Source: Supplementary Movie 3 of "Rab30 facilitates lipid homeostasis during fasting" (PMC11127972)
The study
Rab GTPases control traffic between membranes inside cells. The authors ask what Rab30 does in mouse hepatocytes (liver cells), using knockout mice, protein interaction screens and live imaging of tagged Rab30.

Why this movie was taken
It is part of the description of where Rab30 is in living cells and how it behaves over time. Primary hepatocytes were isolated from mice given an AAV8 virus that makes liver cells overexpress Rab30 tagged with the red fluorescent protein mScarletI (shown in magenta, judging by the dyes). The live Golgi stain C6-NBD-ceramide is green and the nuclear stain Hoechst 33342 is blue. Single merged panel, spinning disk super-resolution confocal (CSU-W1 SoRa), 60x oil objective. Playback is about 4x real speed; the frame interval is not given and no clock is printed. Scale bar 10 µm.

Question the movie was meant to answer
How do Rab30-marked membranes look and behave over time, and how are they placed relative to the stained Golgi?

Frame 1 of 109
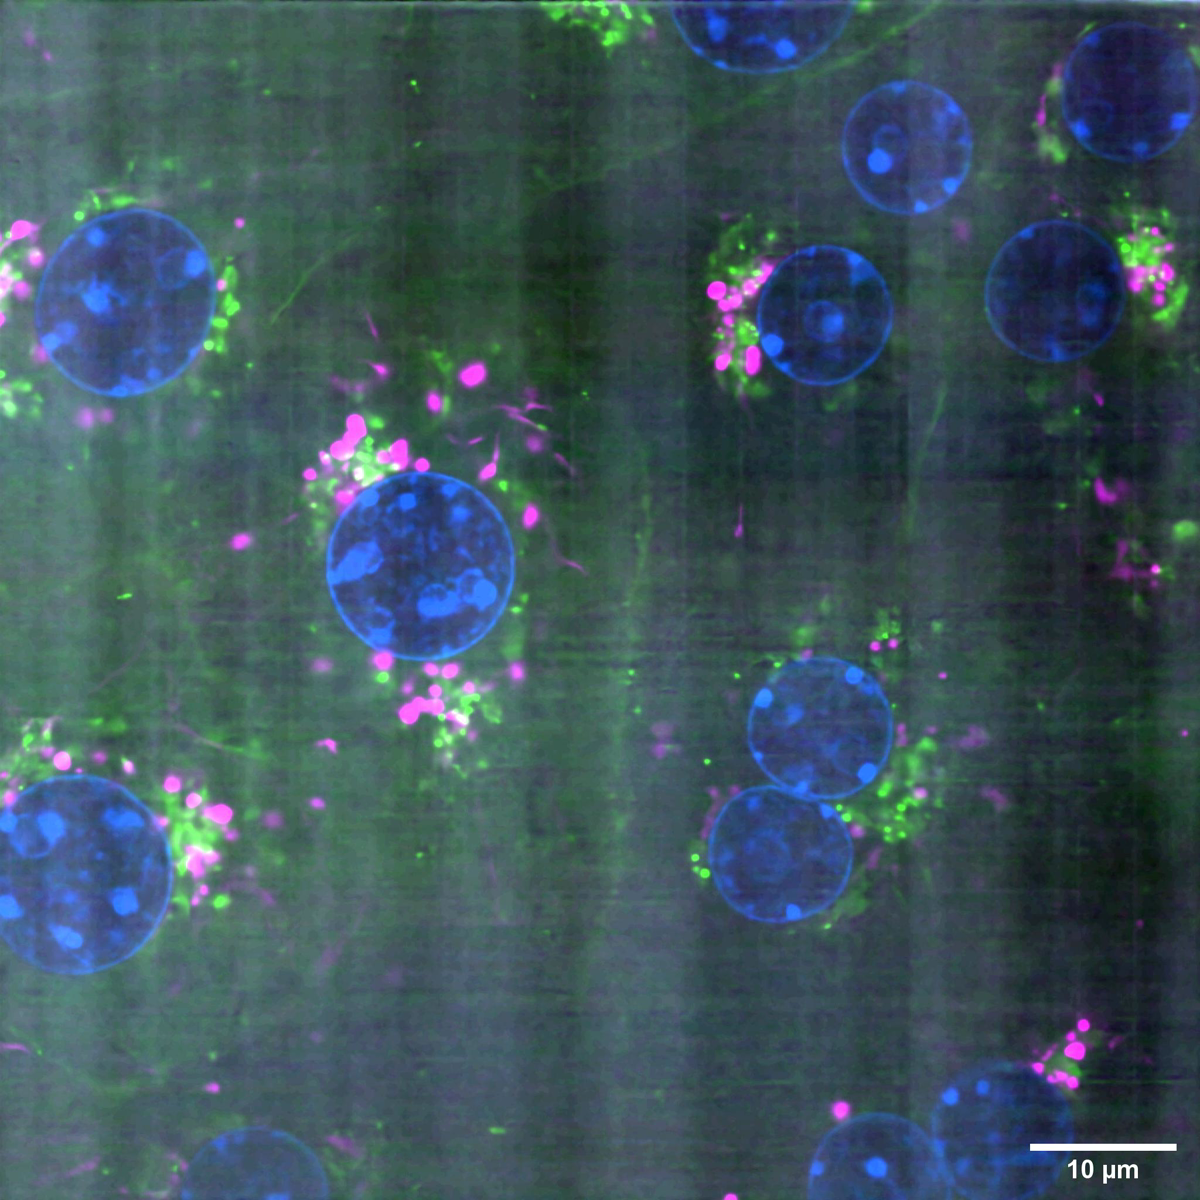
These are primary mouse hepatocytes, secretory cells whose Golgi processes and sorts large amounts of plasma protein and lipid. C6-NBD-ceramide accumulates in Golgi membranes, especially on the trans side, and its fluorescent sphingolipid products can then leave for the cell surface. A Rab is a molecular switch: in its GTP-bound form it sits on a membrane and recruits effectors that help carriers form, move or fuse. Other work places Rab30 at the Golgi; this movie asks which membranes mScarletI-Rab30 occupies in living cells and how they behave.

At the start, the Golgi of many cells lies as fragmented clusters of short tubules and vesicles against the nucleus, sometimes on two sides of it. Rab30 is concentrated in the same places, mostly in rounded bodies about 1–2 µm across that sit against and between ceramide-labelled elements, with only small patches of clear overlap. Around the large central nucleus, Rab30 also marks thin, curved tubules a few micrometres long in the outlying cytoplasm, some tapering from a rounded body. These are probably carriers drawn out along microtubules, but one frame cannot show movement. Overexpression may have enlarged the globules. Rab30 signal varies between cells, through expression or focal plane. The larger nuclei fit hepatocyte polyploidy.

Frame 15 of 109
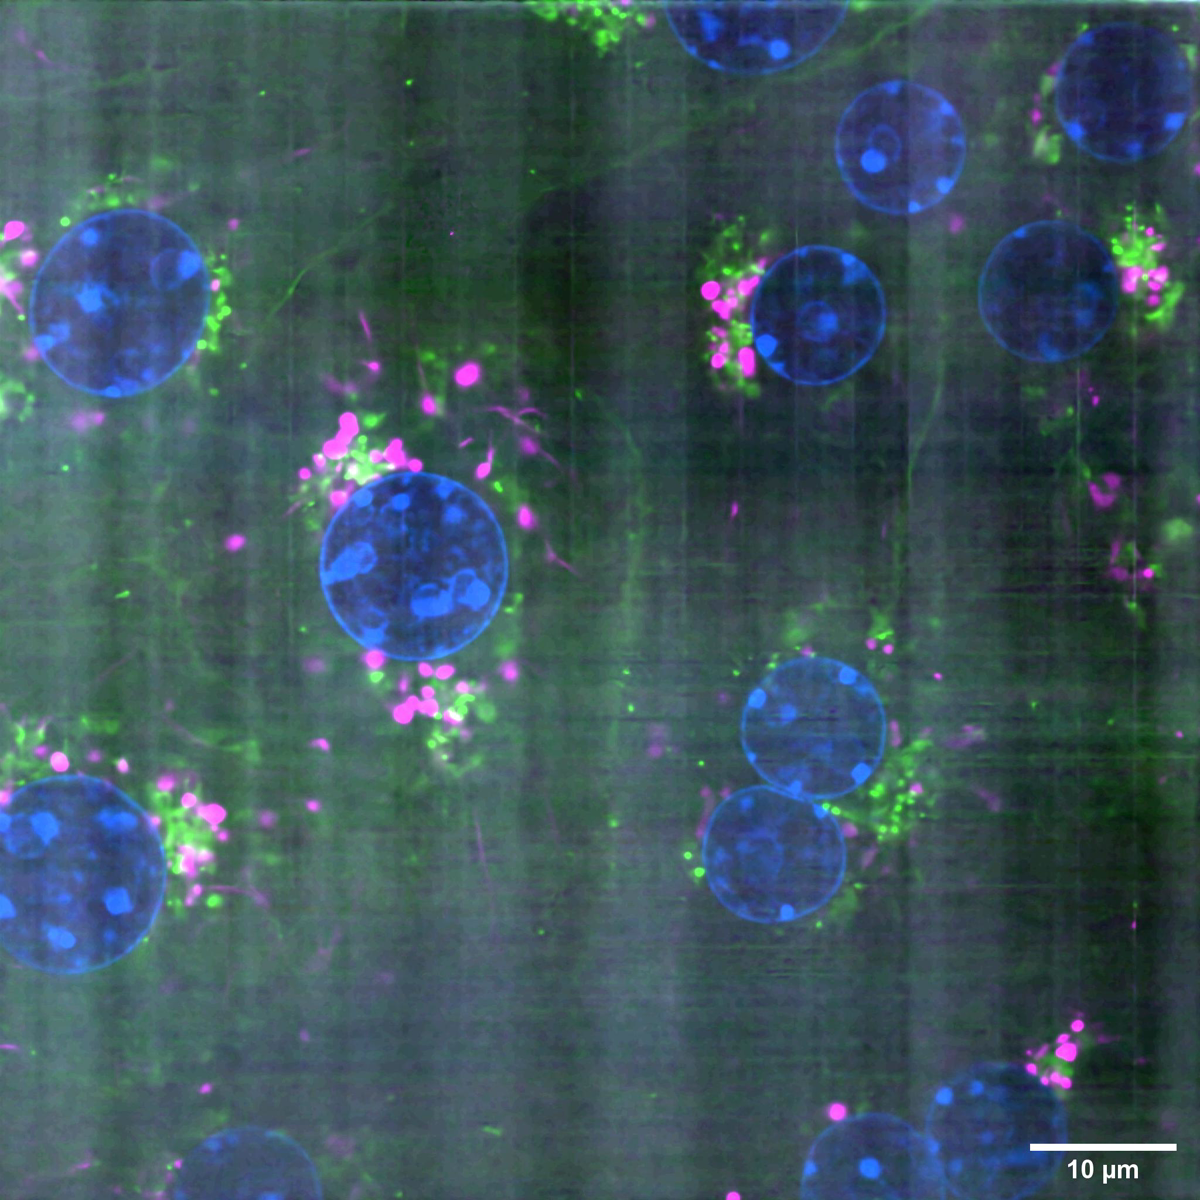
Rab30 tubules pull in and swing while the large globules hold their places. In the upper-left cell, a thin Rab30 tubule about 3 µm long first spans two Rab30 bodies beside the nucleus. By frame 9 it has let go of the far one, leaving a ceramide-bright bead at its free tip, and it then shortens to about 2 µm, carrying the bead back with it. Recoil of stretched membrane or a motor pulling inward would both do this. The bead travels with the tip, so Rab30 tubules and ceramide-rich membrane are probably attached, or one organelle.

Above the large central nucleus, a globule puts out a thin process away from the nucleus from about frame 8, and a free Rab30 rod about 1 µm long turns nearly in place. Faint, blurred strands also run between the globules here, so part of a tubular network probably lies just outside the focal plane. The isolated carrier between cells loses its tail, then moves about 2 µm along one line, as expected on a track, though no microtubules are labelled.

The large globules beside this nucleus stay within about 0.2 µm once shared drift is removed, so they are probably tethered to the Golgi or too bulky to be hauled far.

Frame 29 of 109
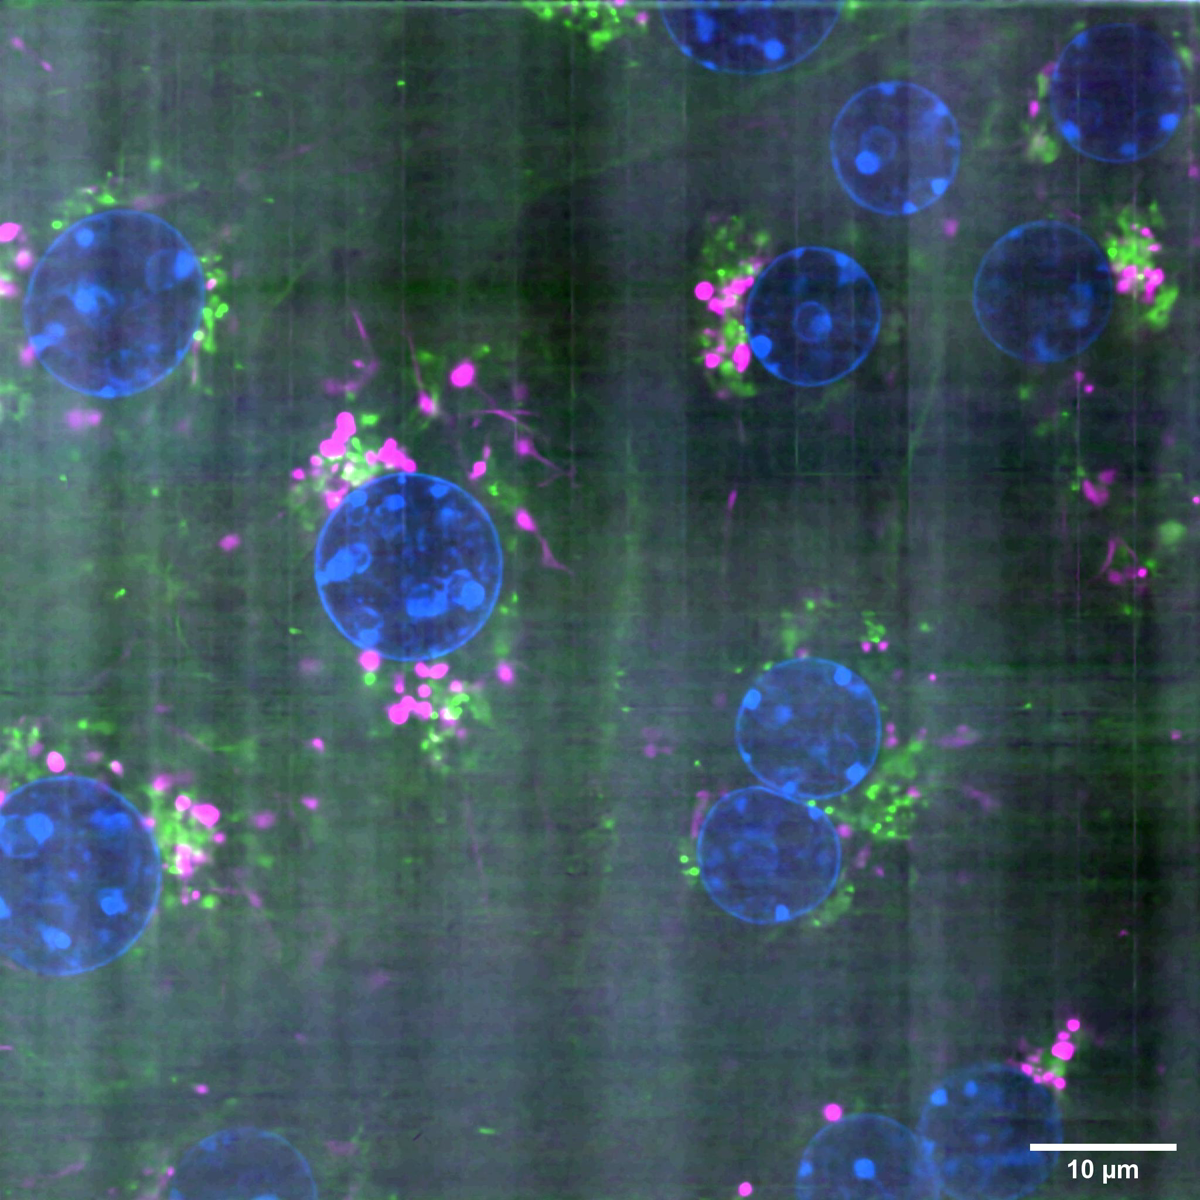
Rab30 membranes are shortening, shuttling and meeting. In the upper-left cell, the tubule with the ceramide bead at its tip draws fully into its parent body by about frame 24; the bead has come back roughly 2.5 µm since it broke free and ends on the Rab30 surface. This could return a Golgi-derived element to the cluster, though fusion cannot be told from contact. On the other side of that nucleus, a tubule about 3 µm long hangs from a ceramide-bright bead, with Rab30 and ceramide alternating along it, so the two labels can share one elongated element.

Above the large central nucleus, the free rod moves about 1.5 µm toward a Rab30 strand while shrinking to a dot, by shortening or turning end-on. The globule's outward process persists, and on the nucleus's outer side the gap between another globule and its tubule fills in. The isolated carrier advances almost 1 µm more with a faint tail behind it. In the right-hand cell, two small Rab30 bodies draw together from about 1.8 to 1.1 µm apart.

A faint strand now shows between the largest outlying globule and the branched tubule. Nuclei across the field slowly change section together, so the focal plane is drifting and such brightening need not be growth.

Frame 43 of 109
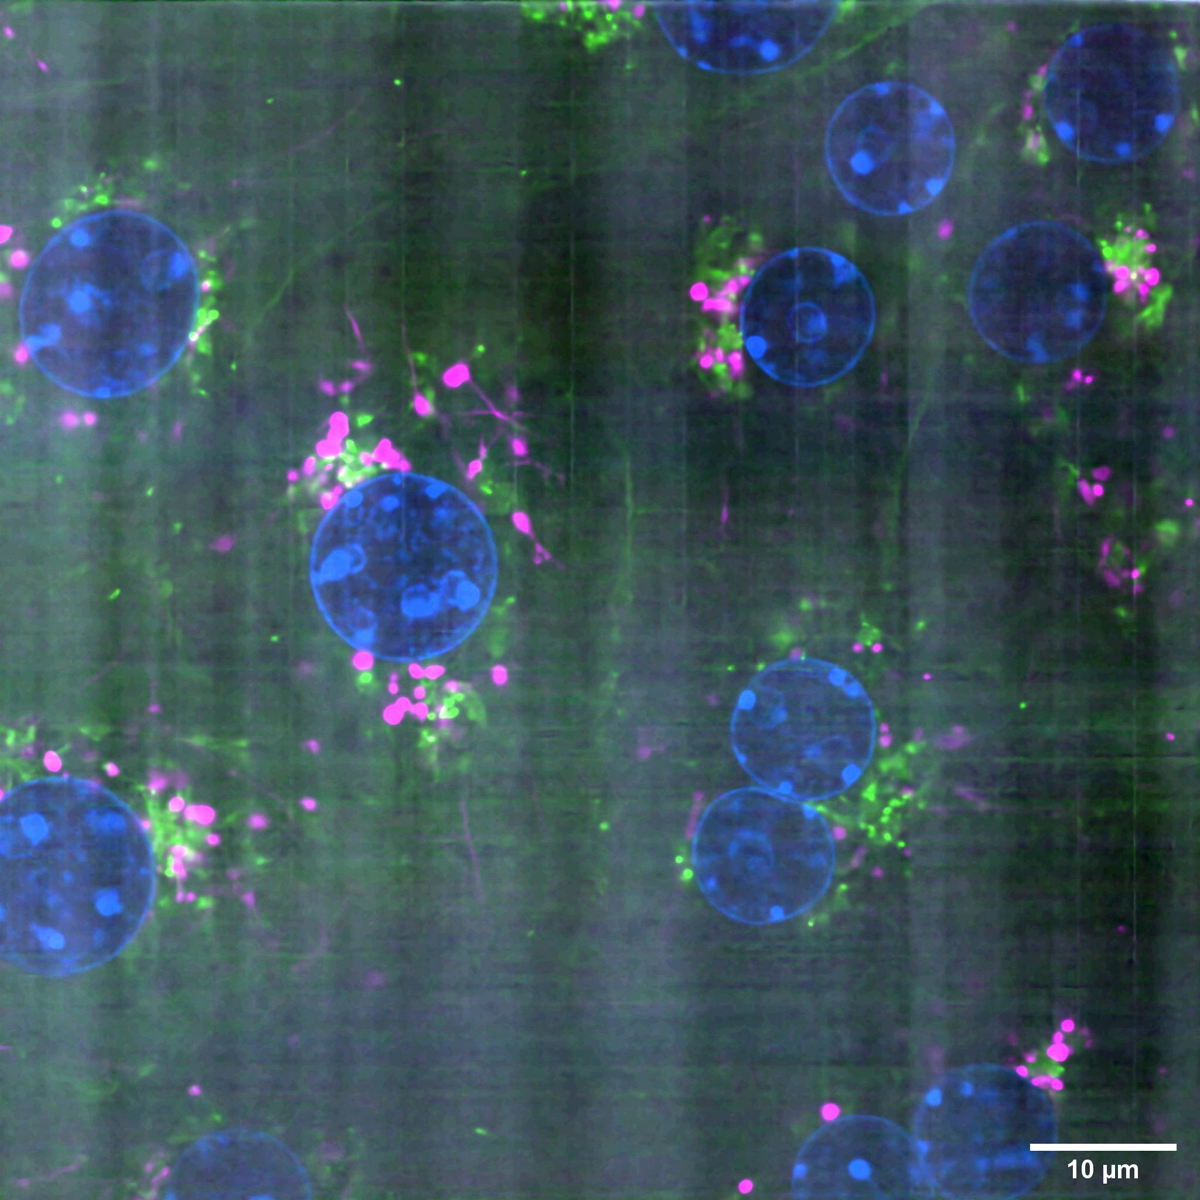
The isolated Rab30 carrier between cells springs back along its own path. It creeps almost 1 µm further, trailing a faint tail several micrometres long, then jumps back about 1.5 µm between frames 40 and 41 and stops as a spindle. A slow advance and a sudden return fit membrane stretched by a motor that then lets go, though the motor and track are unseen.

In the right-hand cell, the two small Rab30 bodies close to about 0.8 µm, almost touching. Above the large central nucleus, the free rod becomes a small spur hanging near the Rab30 strand and can no longer be picked out after about frame 36; it may have joined the strand or left focus. The strand from the largest outlying globule to the branched tubule, about 3 µm long, grows clearer. A weak trace was already there, and the neighbouring outlying globule also sharpens, so focus probably explains part of this.

On the nucleus's outer side, the tapered tail reshapes into a small knobbed fork with a faint tip still reaching outward, so it has remodelled more than retracted. Beyond the outlying globule, the base of the tail begins to slip sideways. Globules beside the Golgi keep their places.

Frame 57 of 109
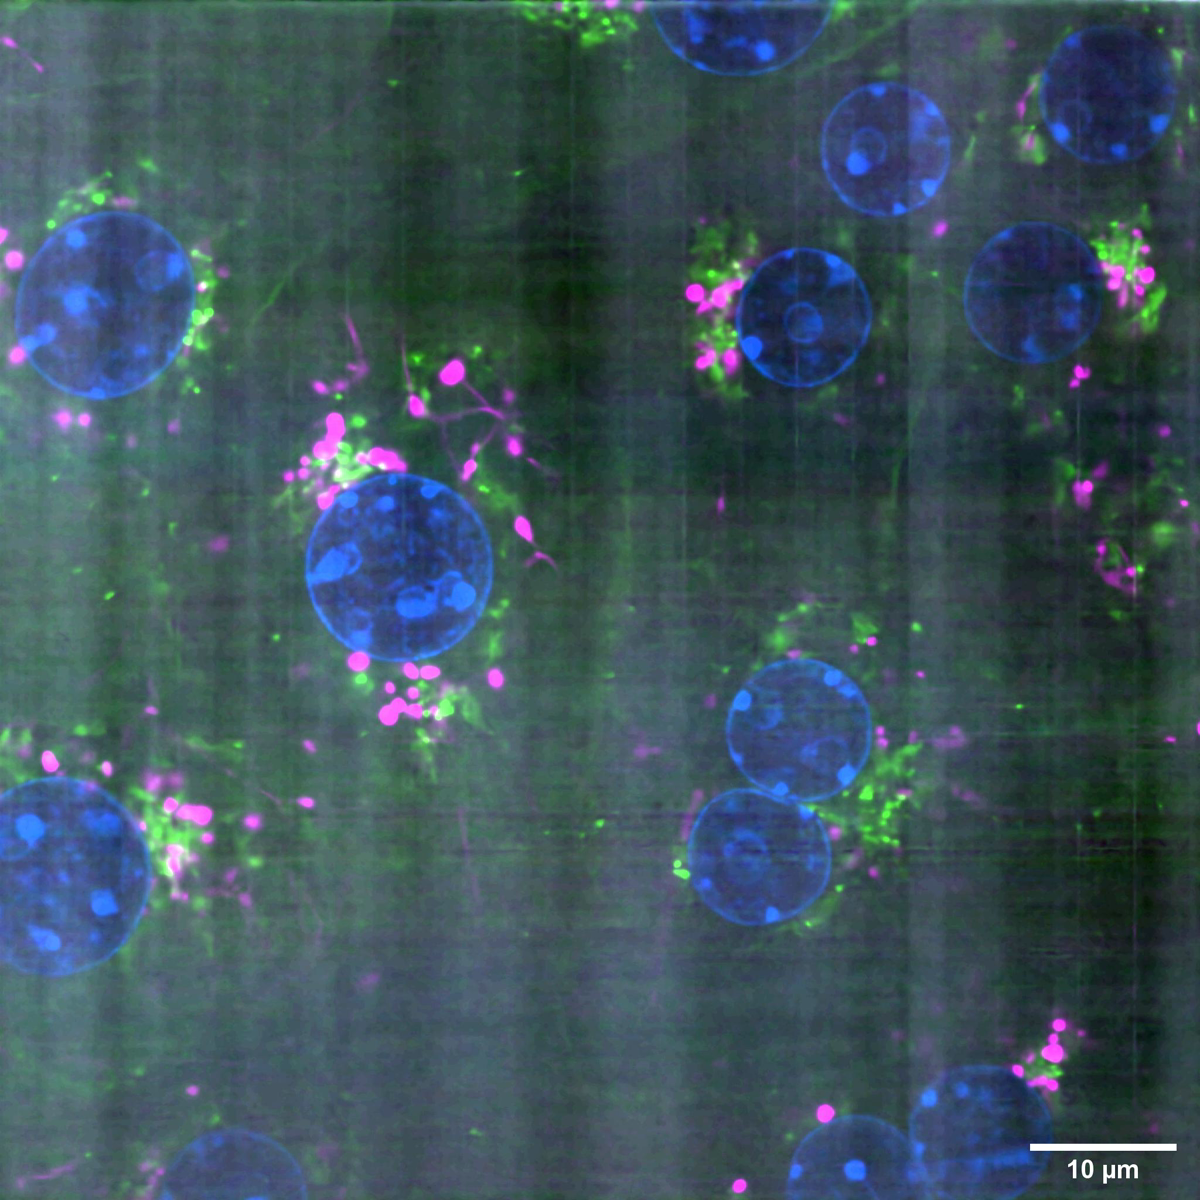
A Rab30 tubule comes away from its globule. Beyond the outlying globule above the large central nucleus, the tail that had been continuous with it slips sideways, and by frames 53–57 a dark gap lies between them while the tubule stays nearby with a bright knob at its near end. This is the best candidate so far for scission, since tension along a tubule can help cut it; a thin neck below detection, or a separate tubule that had only been touching, would look the same.

In the right-hand cell, the two small Rab30 bodies touch by about frame 47, and a third comes against them by frame 57, having first shown as a blur below. Gathering of this sort precedes fusion elsewhere, but only contact is visible here.

The loop of strands linking the globules flickers and brightens. Its course can be followed faintly in earlier frames, so it is probably coming into focus more than being built, although slow filling with Rab30 would look alike. On the nucleus's outer side, the fork's neck thins almost to nothing as the globule, which has moved about 0.8 µm from its starting place, points toward it. The other globules around this nucleus stay within about 0.3 µm.

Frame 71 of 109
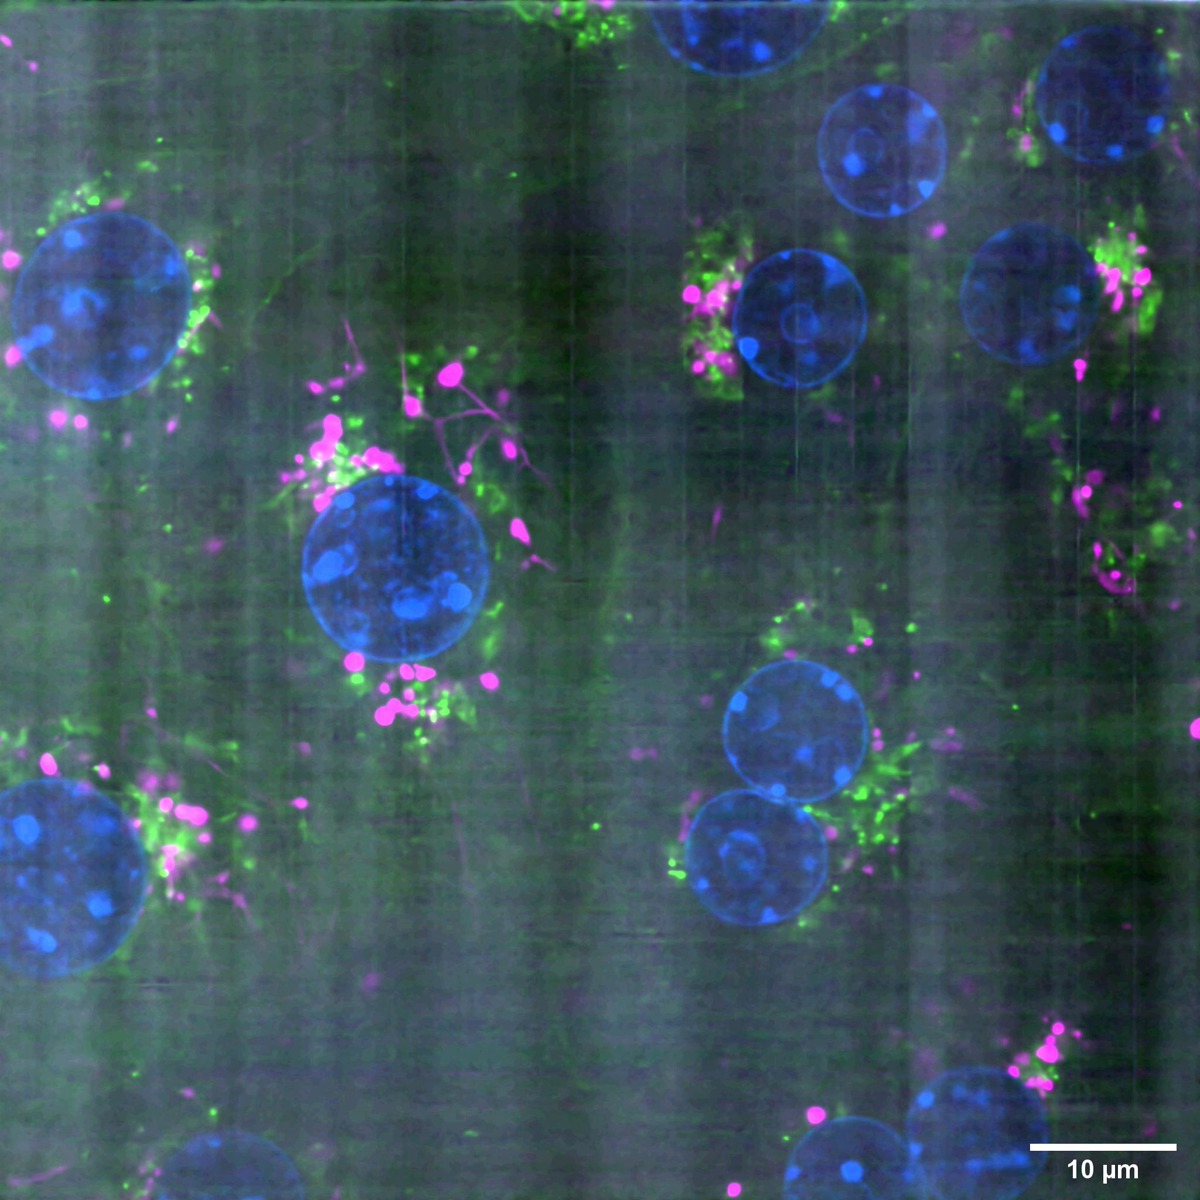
The Rab30 tubule that had parted from the outlying globule closes up to it again. Between frames 57 and 65 it swings into line, its near end slides along the globule's flank toward the strand network, and signal fills the gap; by frame 71 it is forked. The earlier parting was therefore not a release: the tubule is either joined out of plane or a neighbour that slides past the globule, perhaps drawn by a motor.

In the right-hand cell, the three gathered Rab30 bodies rearrange by about frame 65 into one two-lobed body. Fusion of two of them would give this, but one lying behind another would too. Lower in the same cell, a curved Rab30 element begins to show a faint straight tail pointing outward.

The loop above the large central nucleus is now plain, including the arm of 3–4 µm back to the globule nearest the nucleus. A blurred trace of this arm was present from early on, so it has become sharper or richer in Rab30 rather than newly reaching across. The globules at its corners have barely moved, which fits a standing network. Elsewhere, the isolated carrier shifts by about 1 µm and lengthens briefly, and the fork on the nucleus's outer side holds.

